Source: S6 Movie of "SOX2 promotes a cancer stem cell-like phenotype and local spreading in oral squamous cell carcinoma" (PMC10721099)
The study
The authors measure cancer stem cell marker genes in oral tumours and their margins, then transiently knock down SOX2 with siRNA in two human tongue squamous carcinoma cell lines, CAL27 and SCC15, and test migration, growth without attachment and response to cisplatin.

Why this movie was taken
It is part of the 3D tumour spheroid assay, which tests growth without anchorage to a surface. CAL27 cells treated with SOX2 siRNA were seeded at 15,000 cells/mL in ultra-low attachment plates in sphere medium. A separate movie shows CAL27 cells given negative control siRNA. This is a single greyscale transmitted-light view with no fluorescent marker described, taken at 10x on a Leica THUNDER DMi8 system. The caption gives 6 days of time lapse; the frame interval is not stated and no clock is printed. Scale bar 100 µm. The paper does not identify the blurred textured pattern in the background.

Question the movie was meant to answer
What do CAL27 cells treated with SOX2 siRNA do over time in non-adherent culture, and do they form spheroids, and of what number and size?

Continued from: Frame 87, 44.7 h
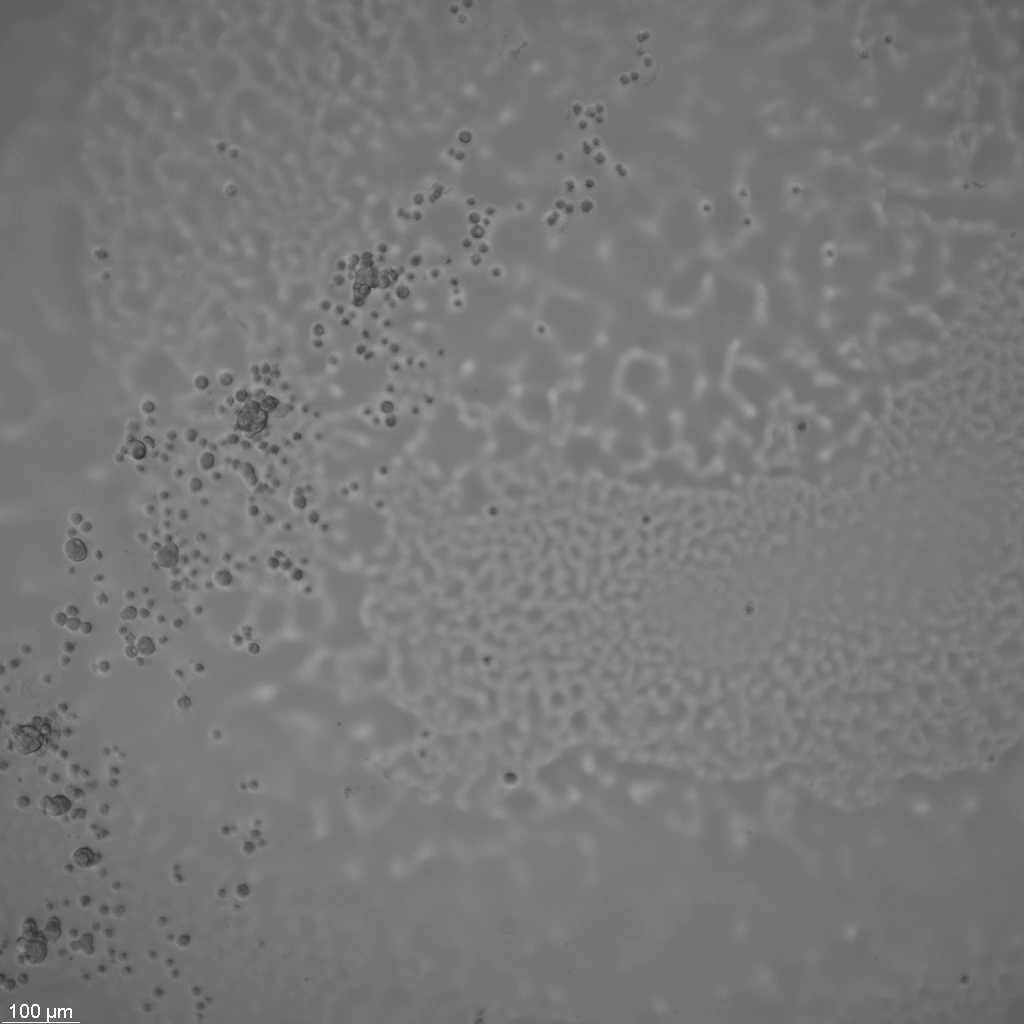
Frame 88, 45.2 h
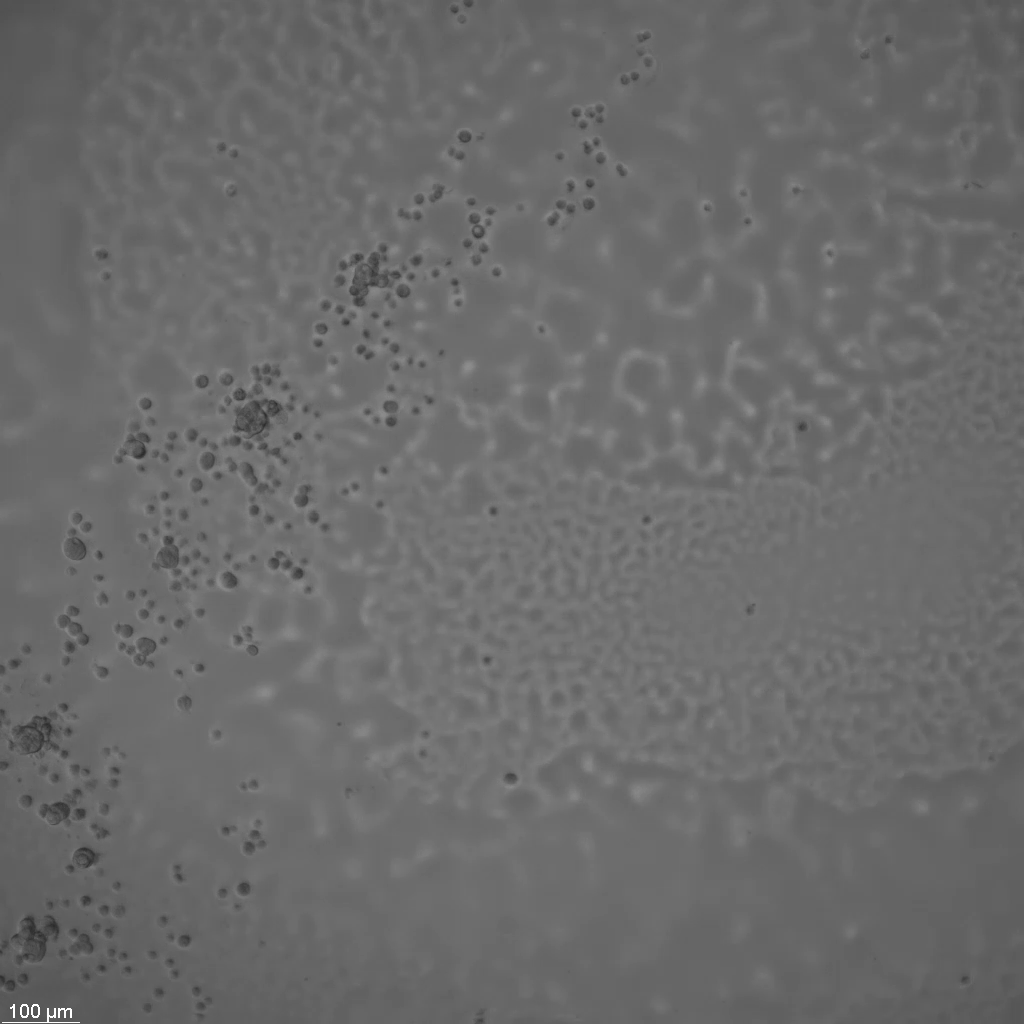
The small CAL27 groups keep exchanging neighbours without visible growth. The four cells I said had separated from an oval stay in contact and swing from a branched cluster into a slanting chain, bringing one end toward the loose pair below. "Separated" was therefore too strong: their contacts had loosened, not been lost. Nearby, a small ringed cell slides around the side of a smooth sphere, and an oval body moves just over 20 µm away from a neighbour that stays put, which argues against bulk drift. Slipping cell–cell contacts and cortical contractility probably drive these moves.

In the two aggregates along the upper band the cores tighten somewhat. One draws its protruding upper cells into a rounder body; the other rearranges into a smoother oval core, while distinct cells stay beside it. A faint body beside the rounder one lasts through both frames; it could be a dying, swollen cell or one out of focus. Most singles barely move, and I see no division.

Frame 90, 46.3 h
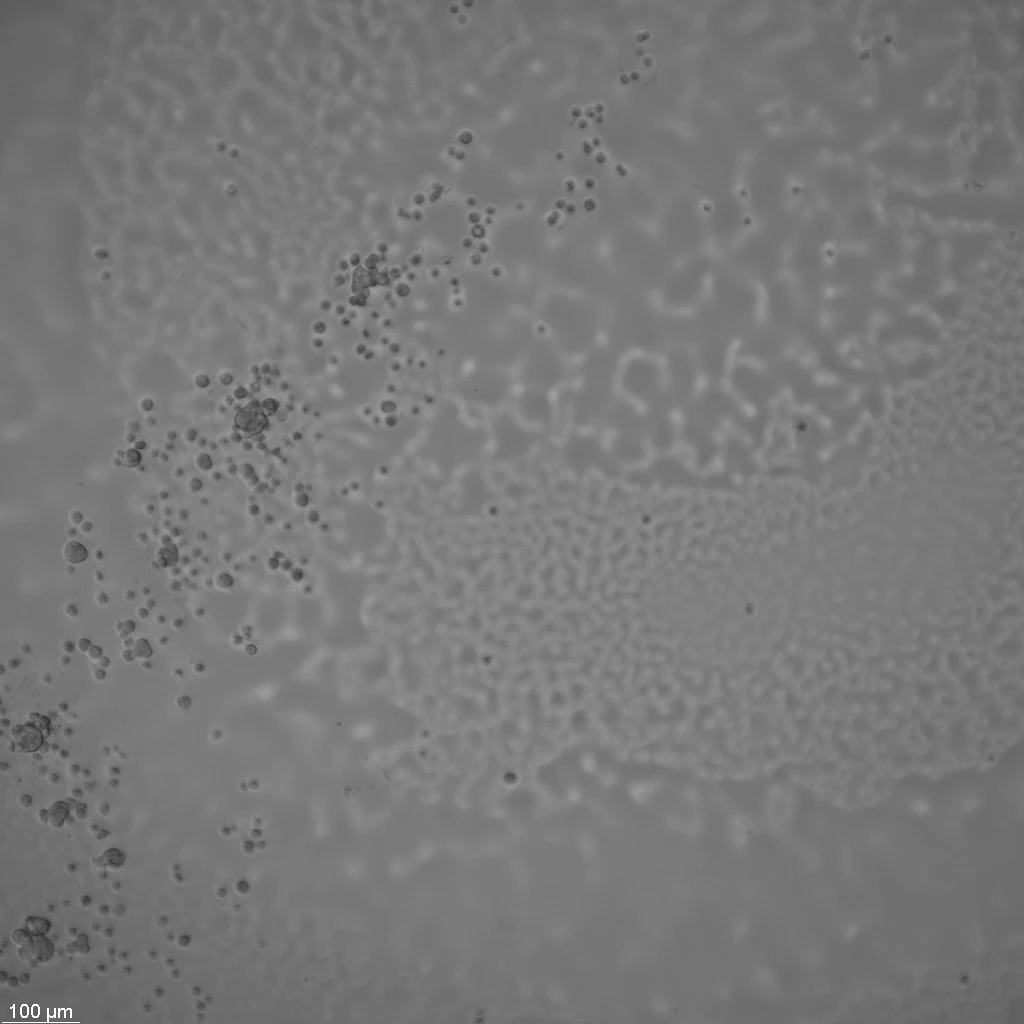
The CAL27 groups keep swapping partners and tightening locally without visible growth. In the four-cell chain, the top cell stays behind as a single while the others shift outward and meet a cell that had been separate, so one contact fails as another forms. The lowest large aggregate draws its many lumps into three or four smoother lobes, and a small group on the sparse side of the band rounds into one compact body. Probably adhesion matures and cortical tension flattens borders within each lobe faster than between lobes.

A rounded body with a curved inner outline moves about 35 µm in the first half hour, then stops, with a small cell at its trailing side. No neighbour ahead could have pulled it, so rolling in local flow or bleb-driven movement fits better, and I relied too heavily on contact pulling at 44.7 h. Its inner outline survives the move, which keeps overlap, a vacuole and entosis all possible. I see no division, and most singles remain still.

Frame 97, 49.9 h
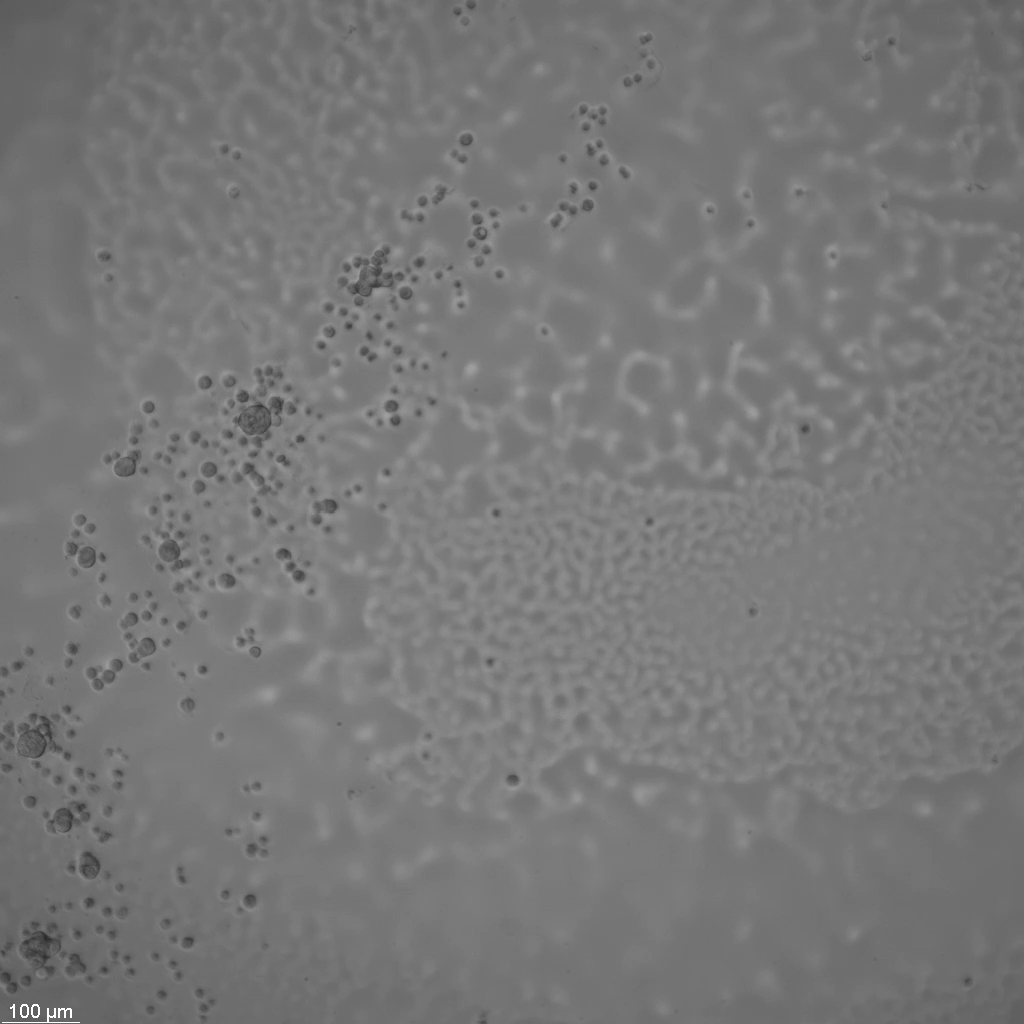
The larger CAL27 groups now compact more convincingly. In the main mid-band aggregate and the big one further down, lumpy cores round into spheres about 40 µm across with blurred internal borders, while small cells stay at the rim. Two smaller groups also become smooth, so cohesion and cortical tension are probably winning locally. This is not universal: the uppermost aggregate stays loose, and the lowest one loses its smooth lobes and is lumpy again.

Two compact bodies travel about 30 µm in opposite directions over roughly three hours. Their opposite courses weaken the idea of a single flow rolling them, and blebbing or rotation against neighbours is possible. The singles around them are poor flow gauges, though: most have shifted only a few µm over many hours and may be stuck to the surface, so local flow is not excluded.

One large body near the band's outer edge becomes smaller as a small, dark and ragged cell appears beside it, with its previous neighbours still in place. A damaged cell emerging from the cluster fits this best; release of an enclosed cell or an unequal division remains possible, but I see no cleavage furrow. Spheroid-like shape is improving, but without evident growth.

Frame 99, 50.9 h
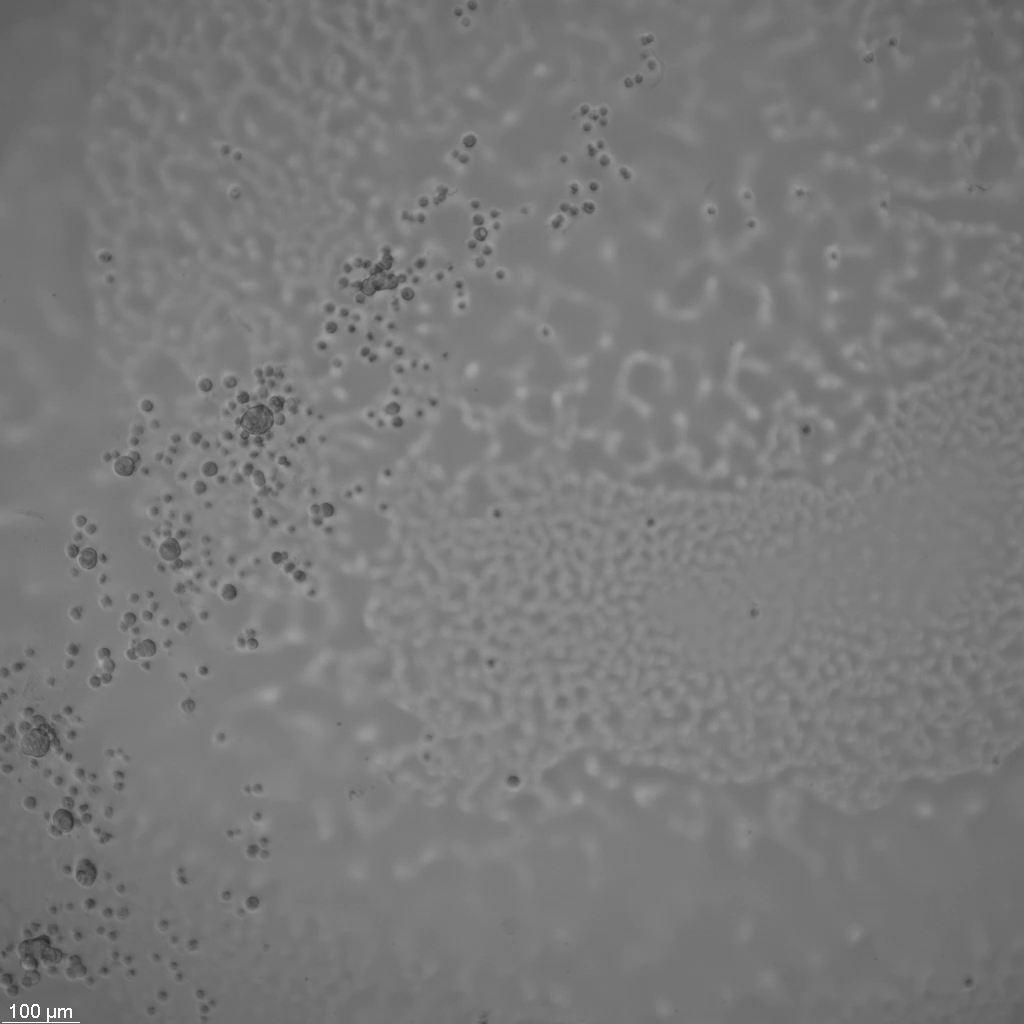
The CAL27 cells have begun to consolidate the uppermost aggregate, while the compact sphere in the main mid-band aggregate, about 40 µm across, holds its form. In the uppermost group, cells that had been loosely arranged around a gap close up within half an hour into a dense bar-like core, still irregular and with an arm of cells. My remark that this aggregate stays loose therefore held only until now. Probably lasting cell–cell contacts let cortical tension draw the cells inward.

Smaller groups show similar pulling. A loose trio closes into a tight triangle, and four cells lying along a slant swing into a more upright stack without clearly separating. One body near the lower band moves roughly 15 µm and looks rounder, while most singles hold still.

Consolidation is not general: the lowest aggregate remains lumpy, with distinct lobes. I see no division or clear gain in mass, so persistence of the mid-band sphere shows cohesion, not self-renewal.

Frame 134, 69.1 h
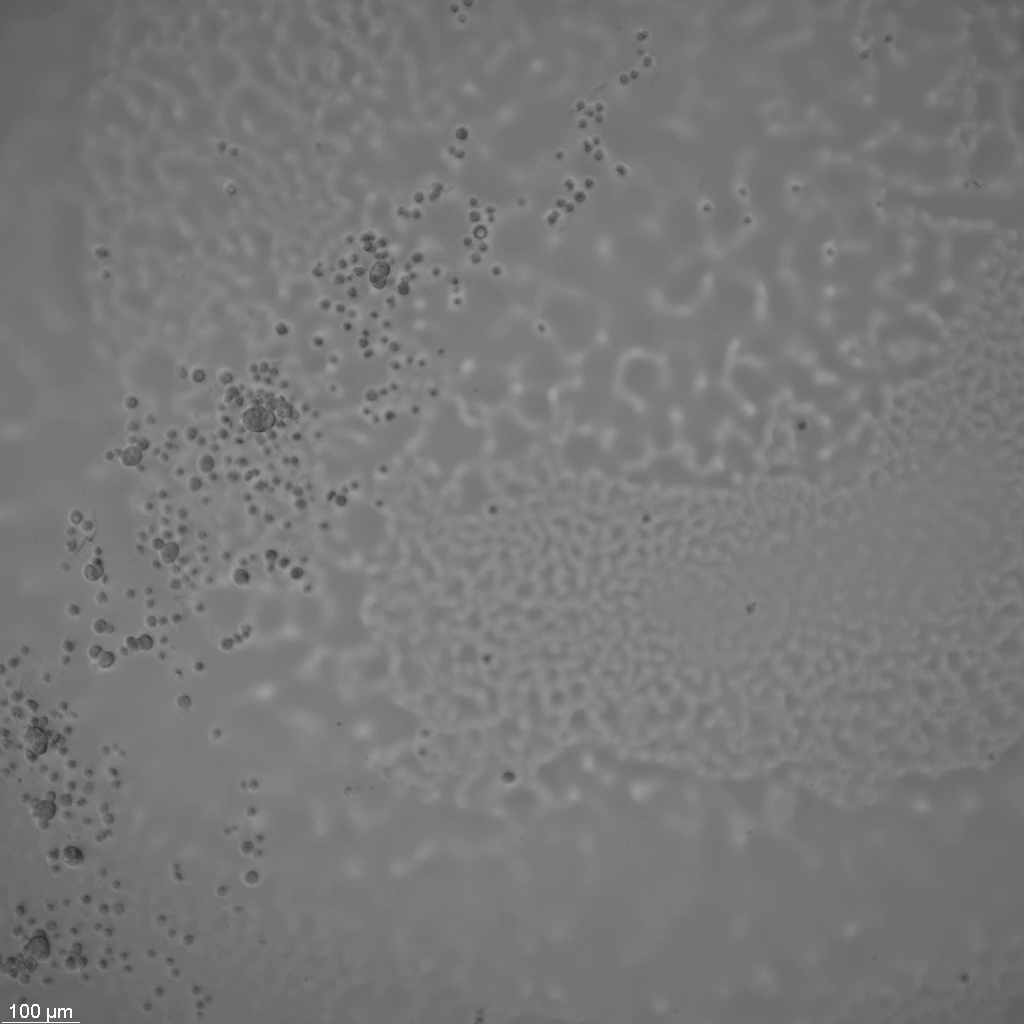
By nearly three days, the CAL27 cells still compact by leaving cells out, not by growing. In the uppermost aggregate, the bar-like core resolves into a smooth oval about 35 µm long, while round cells once joined to it lie around it. The lowest aggregate likewise tightens into a smaller, few-lobed core with loose neighbours. Probably the most cohesive cells draw together under cortical tension and weaker contacts give way.

The main mid-band sphere did not persist as I suggested at 50.9 h: it turned lumpy by about 57 h, then re-formed a compact core with cells bulging at its upper side. A short chain lower in the band folds into a rounded pair by 60 h, so contacts remain active.

One uppermost-band cell keeps its inner ring, now with a paler centre, which favours a vacuole or enclosed cell over passing overlap. Scattered singles are little changed and I see no division, so clonal growth remains unsupported; arrest or slow death could explain that.

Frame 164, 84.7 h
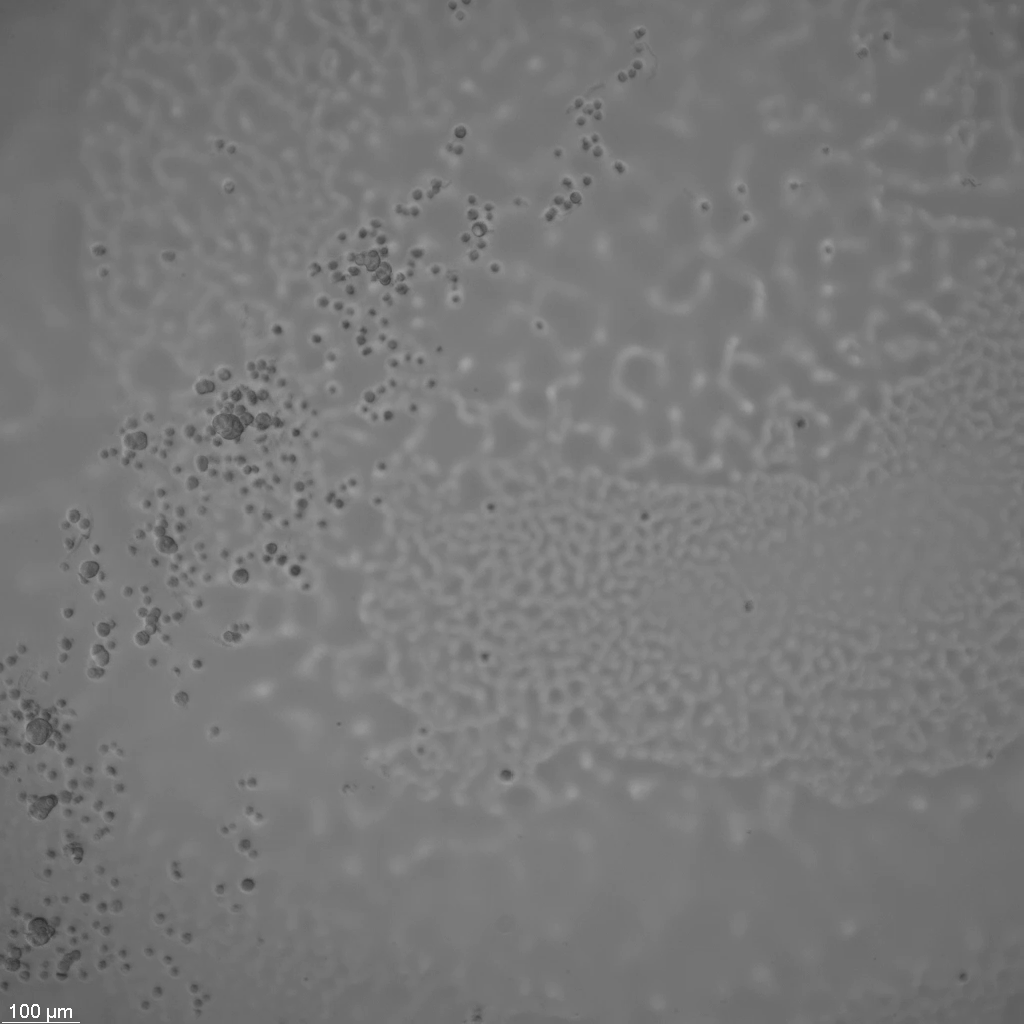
The CAL27 cells still trade partners rather than build larger spheroids, and compaction stays reversible into the fourth day. The smooth oval in the uppermost aggregate, which I had read as a cohesive core, becomes an irregular clump of distinct cells, so its contacts had not matured irreversibly. The main mid-band core, still about 40 µm across, instead shifts roughly 35–40 µm sideways and leaves former neighbours behind. Most nearby singles hold position, so contact-driven pulling or rolling fits better than bulk drift.

Elsewhere, a short chain in the lower band tightens by about 72 h, then reopens and joins small neighbours in a branched group. Further down, two lumpy aggregates gain rounder cores, one as a bar-like group lies separate beside it. Probably cortical tension and slipping adhesions remain near balance.

The ringed cell in the upper band keeps its inner outline, which supports a vacuole or enclosed cell. I see no division, and an extra isolated cell outside the band could simply have settled there. Active remodelling argues against general death, but not against arrest.

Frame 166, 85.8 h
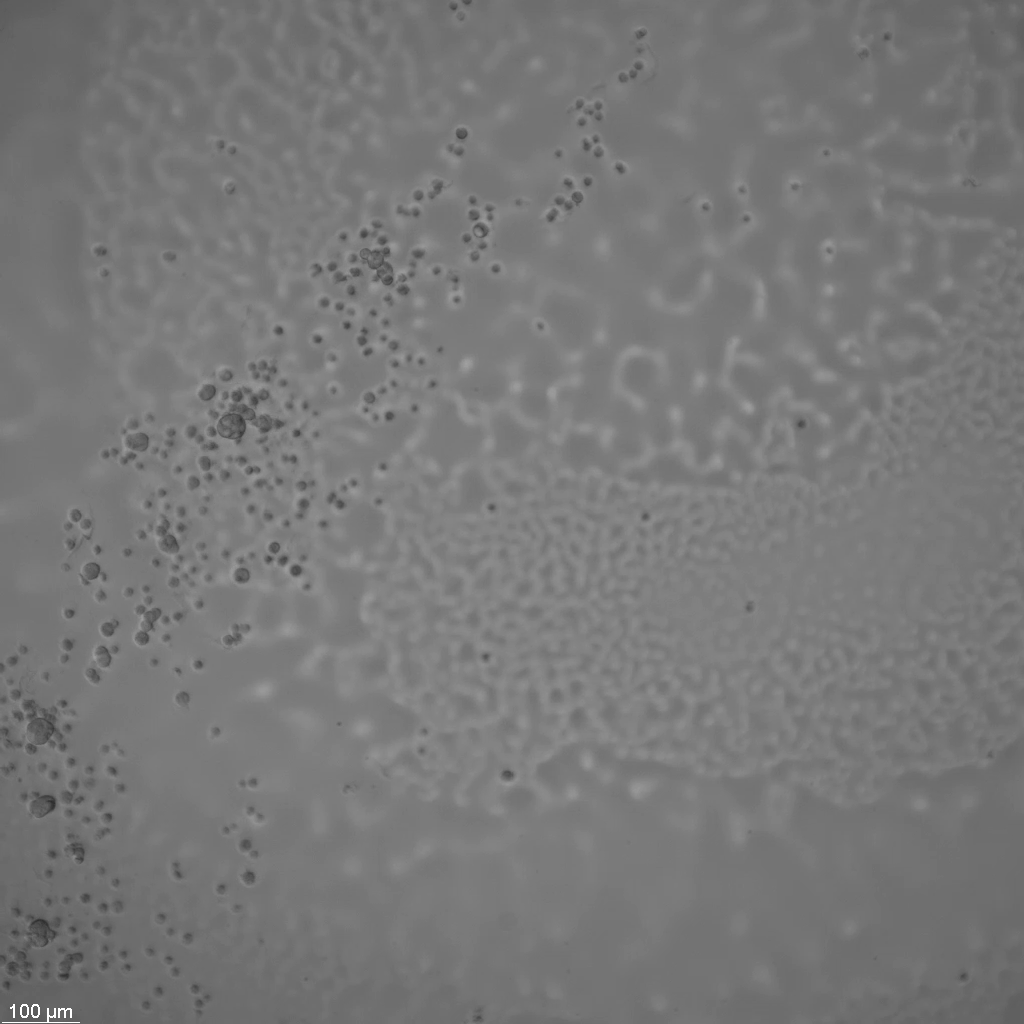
The CAL27 cells tighten several small contacts within an hour while loosening others, so the balance between cohesion and slippage persists. The main mid-band core rounds into a cleaner sphere just under 40 µm across, in two half-hour steps, but curved borders still mark cells inside it, so it is compact without being fully merged. A two-lobed body just above it becomes round, and a lower aggregate with a tapered end draws into a shorter oval. Probably cortical tension is pulling cells over existing adhesions, though rotation could contribute to the change in outline.

In the uppermost aggregate, by contrast, the irregular clump resolves into a short chain of distinct round cells. The bar-like group near the lowest aggregate keeps its layout and stays joined, with only its end cell standing out more clearly, so its contacts hold. These are changes of arrangement, with no evident added mass or division. Most scattered singles hold still, and the ringed cell keeps its inner outline, so a vacuole or enclosed cell stays possible.

